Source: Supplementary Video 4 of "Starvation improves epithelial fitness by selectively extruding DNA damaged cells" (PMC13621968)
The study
The authors starve cultured epithelial monolayers by replacing complete medium with HBSS, film cells being extruded from the layer, and test which signalling, autophagy and lysosomal pathways are involved.

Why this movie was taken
It is one of a pair following autophagy in starved cells; the other movie follows an extruding cell, and this one follows cells that are not extruding. MDCKII (dog kidney epithelial) cells stably express mCherry-GFP-LC3 and are in HBSS. LC3 marks autophagosomes. Puncta with both GFP and mCherry look yellow (autophagosomes not fused to lysosomes, or not acidified); acid quenches GFP, so puncta in acidified, lysosome-fused compartments look red. Single-panel live confocal fluorescence, one frame per min, printed clock (h:min:sec) from 00:00:00 to 00:30:00. How long the cells had been in HBSS at time zero is not stated for this movie. Scale bar 10 µm.

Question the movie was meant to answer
In starved cells that stay in the monolayer, do the number, position and colour of LC3 puncta change over time, and if so how?

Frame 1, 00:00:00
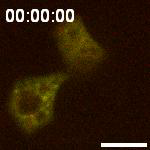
Starved MDCKII cells are handling LC3, the protein that coats forming autophagosomes, while remaining in their epithelial sheet. In other mammalian cells, loss of amino acids and growth factors lowers mTORC1 activity and releases ULK1. LC3 is then attached to lipid on growing membranes that enclose cytoplasm, and fusion with lysosomes returns nutrients. The tandem tag reports this route: GFP and mCherry shine together in cytosol and in unacidified autophagosomes, while mCherry alone persists once acid quenches GFP. The movie asks whether cells that are not extruding build up, move or acidify these compartments over 30 minutes.

At time zero, most LC3 is still spread through the cytoplasm with both fluorophores, so much of the pool is probably unlipidated. The lower cell shows a dark, LC3-poor region about 4 µm across, probably its nucleus, and a few small puncta in the cytoplasm around it. The brightest must still hold GFP, consistent with autophagosomes before acidification; for the dimmer ones, compression hides the colour of single spots. A faint lean toward mCherry beside the nucleus may mark autolysosomes. The upper cell has diffuse LC3 without convincing puncta, perhaps because it is sectioned at another height. The dark surroundings are probably neighbours expressing little reporter. Autophagy seems modest, but one frame cannot separate slow formation from rapid turnover.

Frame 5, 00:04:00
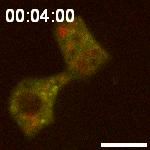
Both cells now show LC3 at two stages of the route: bright puncta that still hold GFP, and larger compartments where mCherry dominates because GFP is probably acid-quenched. In the lower cell, GFP-holding puncta become distinct near the process reaching its neighbour and at the cell edge, while an mCherry-rich patch emerges beside the nucleus from about 3 minutes, consistent with clustered autolysosomes.

In the upper cell, an mCherry-rich body about 2.5 µm across emerges at one corner from about 2 minutes. Its mCherry roughly doubles by 4 minutes while its GFP stays near the starting level, and no bright GFP-holding punctum preceded it, so acidification in place is not the simplest explanation. Autolysosomes may have gathered or fused, or moved into the optical section. A weaker spot of mixed colour lies deeper in the cytoplasm. The section is probably shifting: the upper cell's border facing its neighbour extends by about 2 µm, the link between the cells widens, and a round LC3-poor spot about 2 µm across in the upper cell sharpens and then fades. The cell's earlier lack of puncta was therefore likely in part a matter of focus, and increased autophagic flux is possible but unproven.

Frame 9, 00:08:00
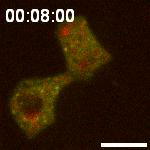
Both cells are keeping their acidic LC3 compartments in place while brighter GFP-holding puncta come and go, so the balance tips modestly toward mCherry-dominant LC3. Since time zero, the mCherry-to-GFP ratio has risen by about a fifth in each cell. GFP itself has not fallen, which argues against bleaching as the cause. In the lower cell, puncta near the process stay bright and regroup until about 6 minutes, then weaken. The mCherry-rich patch strengthens at 7 to 8 minutes, now lying close against the nucleus. In other mammalian cells, dynein carries autophagosomes inward (PMC4906411) and nutrient loss gathers lysosomes near the nucleus (PMC8938454), so delivery and fusion there could explain this. However, no punctum is seen travelling to the patch, and focal drift could contribute.

In the upper cell, the corner body persists throughout, probably a long-lived autolysosome or cluster. A second area, poor in GFP, takes shape near the edge facing the lower cell; its mCherry only matches the surrounding cytoplasm, so it could be acidified LC3 or an LC3-poor structure seen out of focus. A small GFP-holding punctum appears at the cell's free edge by 7 minutes and brightens by 8, perhaps a new or arriving autophagosome. Bright puncta remain few, about two in the upper cell and seven in the lower, without a clear net rise.

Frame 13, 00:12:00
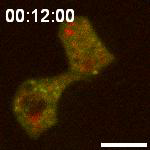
The lower cell's GFP-holding autophagosomes flare at 10 minutes and then fall back, with no clear net gain over the interval. Several puncta between the nucleus and the side bearing the process, and along the cell edge, brighten together at 10 minutes, dim at 11 and only partly return at 12. Both cells brighten in both fluorophores at 10 minutes, so a brief focal shift probably explains much of the flare, although the puncta must exist to be revealed. The mCherry-rich patch persists on the opposite side of the nucleus, so unacidified and acidified LC3 occupy largely separate regions, and no transfer between them is visible. The mCherry-to-GFP ratio holds nearly level in both cells, so the earlier tilt toward acidified LC3 pauses.

In the upper cell, the free-edge punctum moves about 1 µm along the border toward the neighbour by 10 minutes, then fades. It may have left focus, dispersed or acidified, because the colour of so small and dim a structure is not resolved. Another GFP-holding punctum, faint at 11 minutes, brightens by 12 at the edge facing the lower cell. The corner body persists, perhaps as several clustered autolysosomes, and so does the GFP-poor area facing the lower cell.

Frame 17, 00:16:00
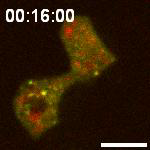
The lower cell shows more unacidified autophagosomes and then holds much of their LC3 in a few bright structures. Its bright GFP-holding puncta spread around the nucleus and cell edge at 13 to 14 minutes and rise from about 8 at 12 minutes to 14 at 15. By 16 minutes fewer dominate: one intense punctum against the nucleus, weaker ones beside it, and a GFP-strong one at the edge. Autophagosomes may have gathered or fused, or one may have recruited more LC3, but one-minute sampling shows no merger. Both cells brighten at 13 minutes and the LC3-poor nuclear region shrinks by about a third, so the optical section has probably shifted, and part of the rise may be structures coming into view. The intense punctum's strong GFP means it has not been acidified, despite lying near the nucleus.

The mCherry-rich patch across the nucleus persists and strengthens, as does the upper cell's corner body, and the mCherry-to-GFP ratio edges upward in both cells. The edge punctum facing the lower cell dims and returns without losing GFP, so its autophagosome probably remains unacidified for at least four minutes.

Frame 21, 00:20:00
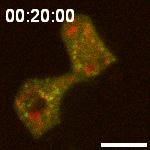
The upper cell now displays more unacidified autophagosomes, while the lower cell's bright LC3 structure gives way to smaller ones. From 18 minutes, bright GFP-holding puncta appear along both sides of the upper cell, taking its count from about three at 16 minutes to eight, and those on the free side form a loose row about 4 µm long by 20. They could be new autophagosomes or existing ones carried along a shared microtubule track, but the cell's sharper texture leaves focal change possible. The GFP-poor area near the edge facing the lower cell, present since early in the movie, gains mCherry from 18 minutes and condenses into a distinct body by 19 to 20, probably autolysosomes clustering. The nearby edge punctum keeps its GFP through 19 minutes, then weakens and shifts slightly.

In the lower cell, the intense perinuclear punctum elongates, resolves into at least two by 18 minutes, and by 20 is replaced by many small puncta between nucleus and process. The 16-minute structure was therefore more likely a temporary cluster than one fused autophagosome. Both long-lived mCherry-rich regions persist, so acidified LC3 remains the more stable pool.

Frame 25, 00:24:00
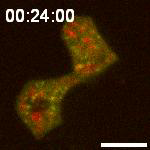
Both cells hold slightly more of their LC3 in acidified compartments than at 20 minutes, and two GFP-strong autophagosomes fade next to the upper cell's mCherry-rich body facing the lower cell. One, beside the body since about 19 minutes, brightens through 23 and is dimmer by 24, when it seems to lean toward mCherry. Docking with lysosomes followed by acid quenching of GFP would fit. However, both fluorophores dim, and colour from the adjoining body spreads over the punctum in this compressed image, so a change in its own colour is not established. The other, on the body's outer side, stays GFP-strong through 23 minutes and lies within about 1 µm of where the edge punctum sat at 19. If it is the same structure, that autophagosome kept its GFP for about 11 minutes before fading at 24.

Deeper in the upper cell, diffuse mCherry-rich signal resolves into separate spots from 22 minutes and a compact body by 24, probably autolysosomes clustering or entering focus. The row of autophagosomes fades after 21 minutes, but bright puncta elsewhere keep the cell's count at six or more. In the lower cell, mCherry-rich spots become distinct around more of the nucleus, while GFP-holding puncta near the process thin out and only partly return.

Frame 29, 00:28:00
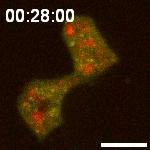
The upper cell keeps its acidified LC3 in three persistent regions that brighten and regroup, while unacidified autophagosomes keep appearing. Its long-lived corner body tightens from a diffuse patch by 25 minutes, brightens and lies about 1 µm farther into the corner by 27 to 28 minutes, suggesting autolysosomes clustering or fusing as they move. The body facing the lower cell also brightens from 26 to 27 minutes. The fading punctum beside it can no longer be separated after 25 minutes, which fits incorporation, dispersal or loss of focus equally well. A GFP-holding punctum, if it is one structure throughout, drifts 1 to 2 µm toward this body from 25 minutes. A rounder, GFP-strong one appears at the cell's free edge at 27 minutes.

The deeper body becomes diffuse at 26 to 27 minutes and re-forms by 28, so its compaction at 24 was not lasting.

In the lower cell, the perinuclear patch persists, whereas GFP-holding puncta opposite it stay bright until 26 minutes, then weaken. Its puncta number shows no sustained change.

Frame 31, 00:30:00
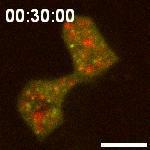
The upper cell's acidified LC3 compartments regroup while an unacidified autophagosome persists at its free edge. The compact mCherry-rich body in the corner loosens at 29 minutes and by 30 becomes two, a brighter one at the corner and a weaker one about 2 µm deeper. Its earlier tightening was therefore probably temporary clustering of separate autolysosomes, not lasting fusion, though focal change could contribute. Meanwhile the deeper body compacts again and becomes the cell's strongest mCherry-rich structure at 30. The free-edge punctum sharpens, stays almost in place and keeps strong GFP, so it has probably remained unacidified since 27 minutes. In the lower cell, the perinuclear mCherry-rich patch persists, while small puncta continue to change.

Over 30 minutes, the mCherry-to-GFP ratio rises by roughly 35 to 40% in both cells, mainly within the mCherry-rich regions and without loss of GFP, so LC3 is probably accumulating in acid compartments. Bright GFP-holding puncta also become more numerous, from one or none to about six in the upper cell and from about six to nine in the lower, but both counts level off after the middle of the movie. The lower cell's LC3-poor nuclear region shrinks from about 17 µm² in the first 10 minutes to 5 µm², so a shifting section may contribute to both trends. This fits ongoing autophagic turnover, but without blocking lysosomal degradation the movie cannot measure flux.

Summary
Starved MDCKII cells that stay in the monolayer keep two LC3 pools and gradually shift toward the acidified one. In other mammalian cells, low mTORC1 activity drives LC3 lipidation on forming autophagosomes, which then fuse with lysosomes; acid quenches GFP while mCherry persists. Here, LC3 was mostly diffuse at 0 minutes, with small puncta in the lower cell. By 4 to 8 minutes, mCherry-rich compartments, probably clustered autolysosomes, stood out beside the lower cell's nucleus and at one corner of the upper cell. They persisted to 30 minutes and strengthened, while the upper cell gained two more, one facing the lower cell and one deeper, and its corner body divided by the end. Unacidified autophagosomes were more transient: the lower cell's multiplied at 13 to 15 minutes and formed an intense perinuclear structure at 16 that resolved into several puncta by 18, and the upper cell formed a loose row by 20. Exceptions lasted longer: a GFP-strong punctum at the upper cell's edge was seen from 12 to 19 minutes and probably again at 21 to 23, and another from 27 to 30. The cells therefore probably keep forming and acidifying autophagosomes.

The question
Number: bright GFP-holding puncta rise, from one or none to about seven in the upper cell by 18 to 23 minutes and from about six to ten in the lower, then level off or ease. Position: they lie at cell edges and around the nucleus, with no consistent directed movement; the lower cell's mCherry-rich patch stays beside the nucleus, the upper cell's bodies lie at its corner, near the border and deeper inside. Colour: the mCherry-to-GFP ratio rises by about a fifth by 8 minutes and 35 to 40% by 30, in both cells. GFP does not fall, so bleaching is not the cause. No single punctum convincingly changes colour; the best candidate (23 to 24 minutes) adjoins an mCherry-rich body whose colour spreads over it. In the companion movie, the extruding cell's ratio rises only about 10% over 18 minutes before it rounds up, although display settings may differ. Two cells, one shifting optical section, poor focus at time zero and unknown prior starvation prevent a firm flux estimate.

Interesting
1. One GFP-strong punctum at the upper cell's edge probably stays unacidified for about 11 minutes, in a cell that already holds acidic LC3. Confidence is moderate, because it weakens at 20 minutes and returns about 1 µm away. In HEK293T cells, some LAMP1-positive LC3 vesicles are still neutral (PMC8732932), so either late fusion or late acidification could explain it. Fast z-stacks with LAMP1 and a pH-sensitive lysosome dye would separate these.

2. Acidified LC3 lies beside the nucleus in the lower cell but also near the border in the upper cell. Starvation gathers lysosomes near the nucleus in HeLa cells (PMC8938454), whereas acidic LC3 vesicles favour the periphery in HEK293T cells (PMC8732932), so positioning may differ between neighbours. Confidence is moderate for location and low for cause. LAMP1, nuclear and microtubule labels, with dynein or Arl8b perturbation, would test transport.

3. The lower cell's LC3-poor nuclear region shrinks from about 17 µm² before 10 minutes to 10 µm² by 14 and 5 µm² by 30, while the link between the cells widens from 2.5 to 5 µm in the first 10 minutes. The cells may be changing shape or height under starvation. Confidence is low, because brightness in the two cells also fluctuates together from minute to minute, which favours a moving focal plane. Three-dimensional imaging with membrane and nuclear markers, in HBSS and complete medium, would decide.

